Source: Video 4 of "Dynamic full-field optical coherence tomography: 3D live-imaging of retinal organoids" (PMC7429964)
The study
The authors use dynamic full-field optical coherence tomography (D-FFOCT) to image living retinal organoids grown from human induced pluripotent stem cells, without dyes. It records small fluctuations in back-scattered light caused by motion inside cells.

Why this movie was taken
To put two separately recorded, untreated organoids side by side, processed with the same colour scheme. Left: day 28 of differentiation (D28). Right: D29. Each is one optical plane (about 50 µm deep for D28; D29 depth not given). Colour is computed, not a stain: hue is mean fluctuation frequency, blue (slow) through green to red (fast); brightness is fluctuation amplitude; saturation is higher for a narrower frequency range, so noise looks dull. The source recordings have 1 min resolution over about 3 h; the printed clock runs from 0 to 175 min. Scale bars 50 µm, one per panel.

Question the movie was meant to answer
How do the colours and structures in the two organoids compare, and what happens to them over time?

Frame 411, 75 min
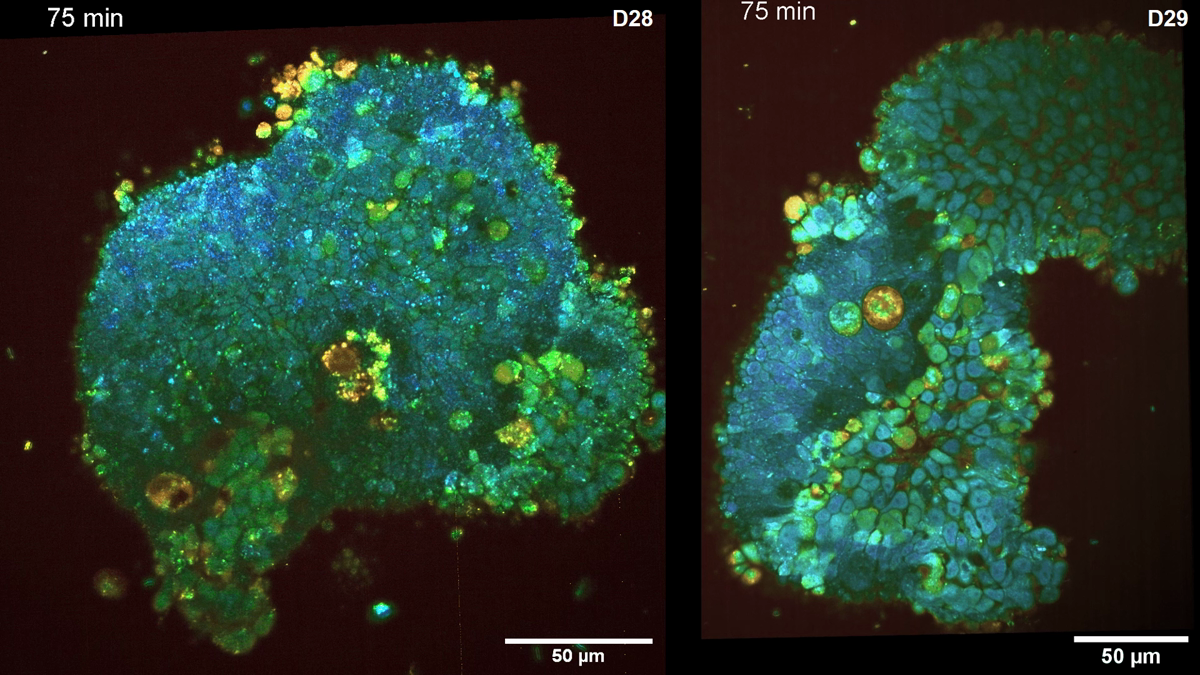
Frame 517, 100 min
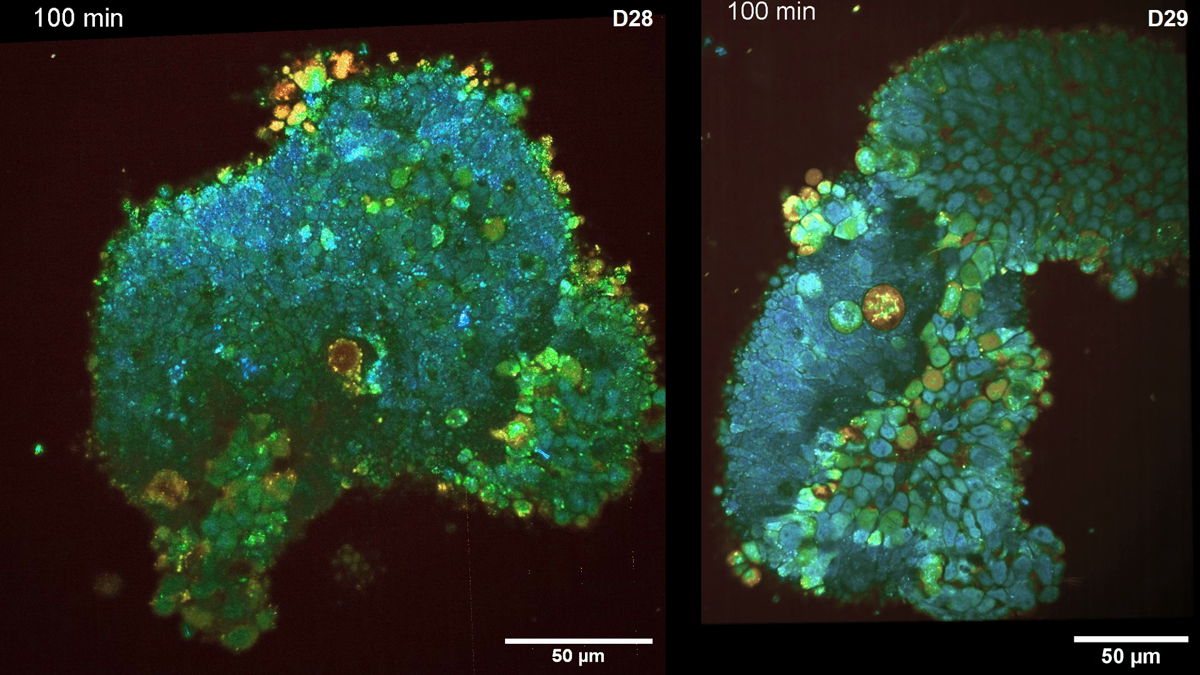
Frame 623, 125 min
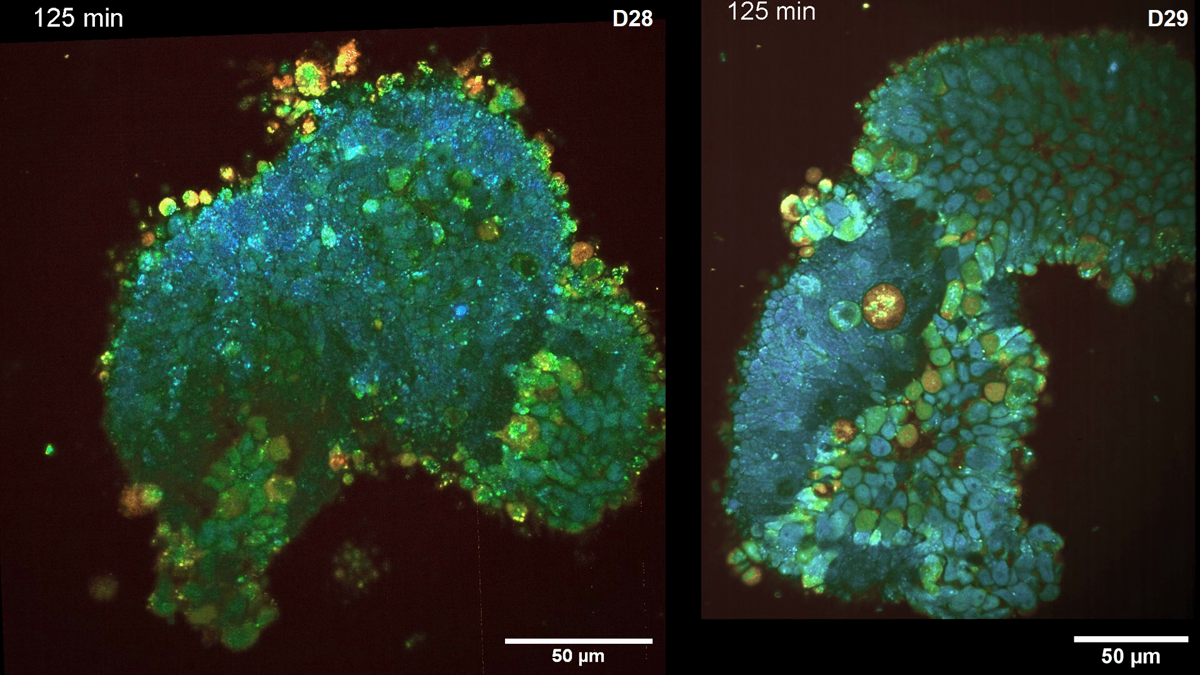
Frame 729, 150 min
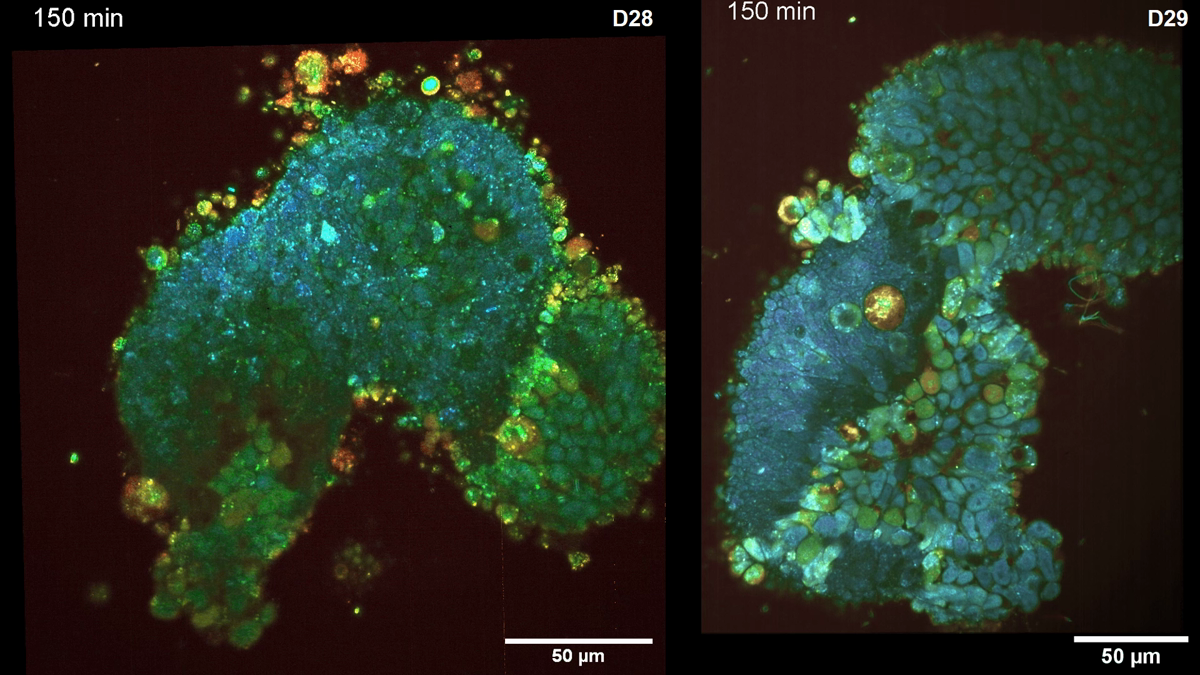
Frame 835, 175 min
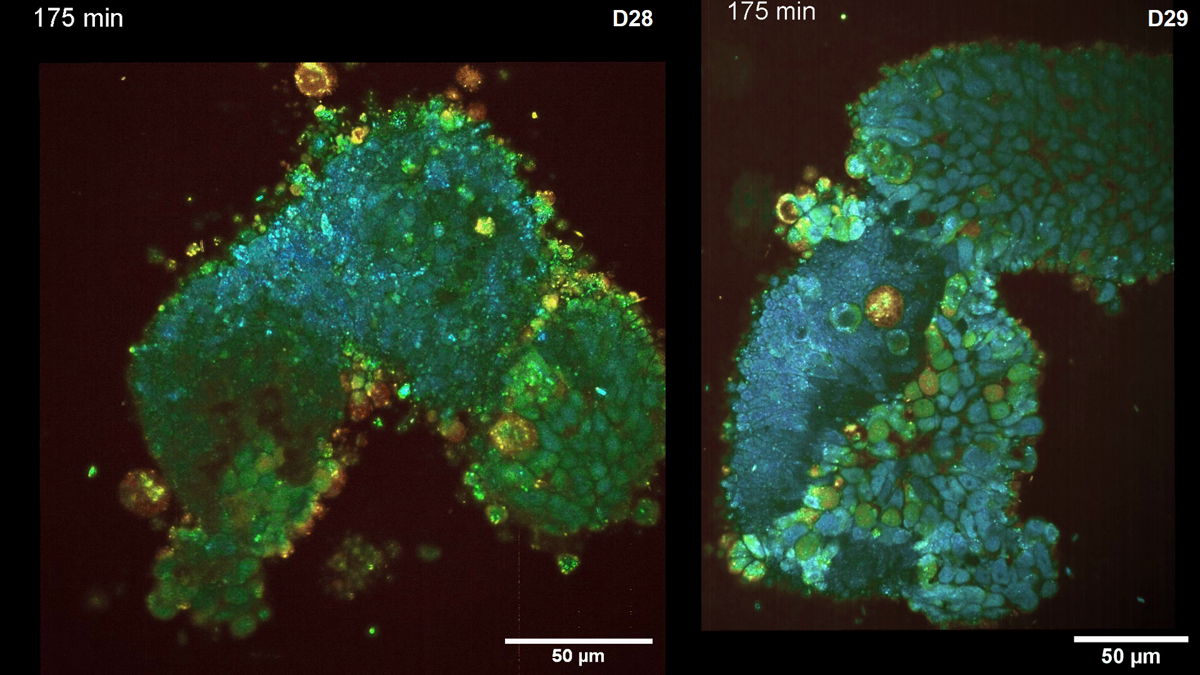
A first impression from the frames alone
A rounded low-signal domain acquires a sharp curved border inside the tissue. Seen: from about 130 min the left lobe shows a broad rounded territory of weak, less purely slow fluctuation. By 141 to 146 min it meets the slow upper sheet along a clear arc, and the arc remains at 175 min. The notes record signal loss in the lower half but not this internal border. Inference: it could be a second neuroepithelial vesicle or rosette fused to the sheet, a tissue compartment losing activity together, or a deeper dome coming into view as the organoid tilts. A shared border across many cells suggests a tissue unit rather than independent deaths.

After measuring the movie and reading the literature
A dim lobe gains a visible inner border
In one lobe of one living retinal organoid that was dim from the start, cells fade further over three hours and part of the lobe comes to stand out from its brighter neighbour along a narrow curved border near a newly opened notch; why it fades is untested.

First, what is missing: this is one arc in one lobe of one organoid, with no viability or tissue marker and no depth stack after the start. The cause of fading is untested.

The day-28 organoid changes shape over three hours. A central pocket of very active cells empties, a notch opens from below into its place, and two lobes are left hanging from an upper sheet. The first reader saw a curved border appear in the left lobe.

The border is real, with corrections. The lobe is dim from the first minute, as Fig. 1g-j of the paper also shows. What changes is a local step: about 0.04 until 85 min, above 60 control arcs from about 110 min, about 0.12 after 136 min. It stays at one radius in the lobe. It is sharp, 2-6 um, at only 4 of 10 angles. The loss of 'slow' colour mostly follows the dimming.

How unusual is it? Changes of this size occur in 31 of 400 random arcs in D28, so size alone is not special. A whole arc going from no step to a one-signed step of 0.12 occurs in 1 of 400, and in 0 of 400 in D29 and D42; I set those thresholds after seeing the target.

The active cells beside the arc are gone by about 110 min and the notch then advances. Curved cell rows are visible there by 50-75 min. I infer an older fold or interface whose two sides come to differ.

Could it be depth? Until 62-75 min the upper sheet and left lobe creep towards the surface, where the stack shows no positive step at the arc. During the main rise, 100-136 min, lobe texture changes no more than a depth shift of about 4 um would cause, and the arc patch 6-7 um. That is too little to reach the deep planes where a positive step exists. Against this, a low-left patch matched deeper planes, weakly, slow tilt over the whole movie is not excluded, and absolute depth is unknown when the border forms. Scattering probably adds to the dim background.

The paper describes another border and the loss of the central cells, not this arc, and shows that two dead cells lack dynamic signal. A growing low-dynamics region is known in a tumour spheroid imaged without CO2. What is left as new is small: a partial narrow limit to fading, beside an opening notch. A fused vesicle and coordinated loss are not shown. Repeated depth stacks with a viability dye would decide.

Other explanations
1. Tilt or uplift bringing deeper, dimmer tissue into the plane (about 25%). For: low-left patch matched 51 um at 0 min and 61-62 um at 12-62 min; weak positive arc step only in deep planes (0.03-0.07 at 59-89 um, 0.12-0.13 at 93-97 um); deep lower left is dim and greenish; the arc patch could have moved up to 6-7 um at 100-136 min. Against: that match is weak (NCC 0.29-0.34); grid fits show about 0 deg tilt to 50 min and 2.8 deg at 75 min with few lower patches; self-match limits the depth change in the lobe to about 4 um during the main rise, too little to reach those planes. Slow cumulative tilt over the whole movie is not excluded: 100->150 min matches are only 0.28-0.48.
2. Shadow or scattering by overlying tissue as sole cause (about 12%; likely adds to the dim background). For: amplitude falls and hue goes green with depth; hue follows amplitude; depth loss by scattering is known. Against: at NA 0.8 a shadow from tens of um above should be wider than 2-6 um (inference).
3. Simple focal drift (about 3%): wrong direction where measurable.
4. A second vesicle newly fused (about 2% as an event): the lobe is continuous at 0 min and in the stack. A pre-existing second vesicle is possible and unproven.
5. Chance among many changing places, display or registration artefact (about 3%): local ratio, fixed to tissue; joint pattern 1 of 400 random arcs.

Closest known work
Nearest: PMC8606131 (passages opened): dynamic OCT of an MCF-7 spheroid over 20 h without CO2 supply; a low-dynamics core grows until it covers almost the whole spheroid, read as necrosis. Same: a low-signal region deepening during imaging. Different: tumour spheroid, core-shell, slower. Left as new: only the partial, narrow arc next to an opening notch, in one retinal organoid.
PMC7429964 (source, opened): same recording; right border and central cell loss, not this arc.
PMC10539404 (passages opened): D-FFOCT of one retinal organoid over 17 days, rosettes with long lumens; no matching report in passages read.
PMC13405923 (passages opened): multiple scattering lowers dynamic contrast at depth; supports the optical rival.
PMC12384366 (abstract only): FF-OCT of dying HeLa cells; no tissue border.

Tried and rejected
First stack matching printed nothing. The unconstrained rerun matched well only at early times and was replaced by limited offsets and a patch grid; absolute matches after about 75-100 min were not used. First growth null did not follow tissue locally and was repeated with tracked arcs; both are reported because both show large changes are common in D28. The 60-arc control tests size at one time, not growth. Absolute brightness loss was not used because of display saturation. Section area (28246->21490 um2) was not used as a depth gauge because the organoid changes shape. The late section resembles no single stack plane by eye.

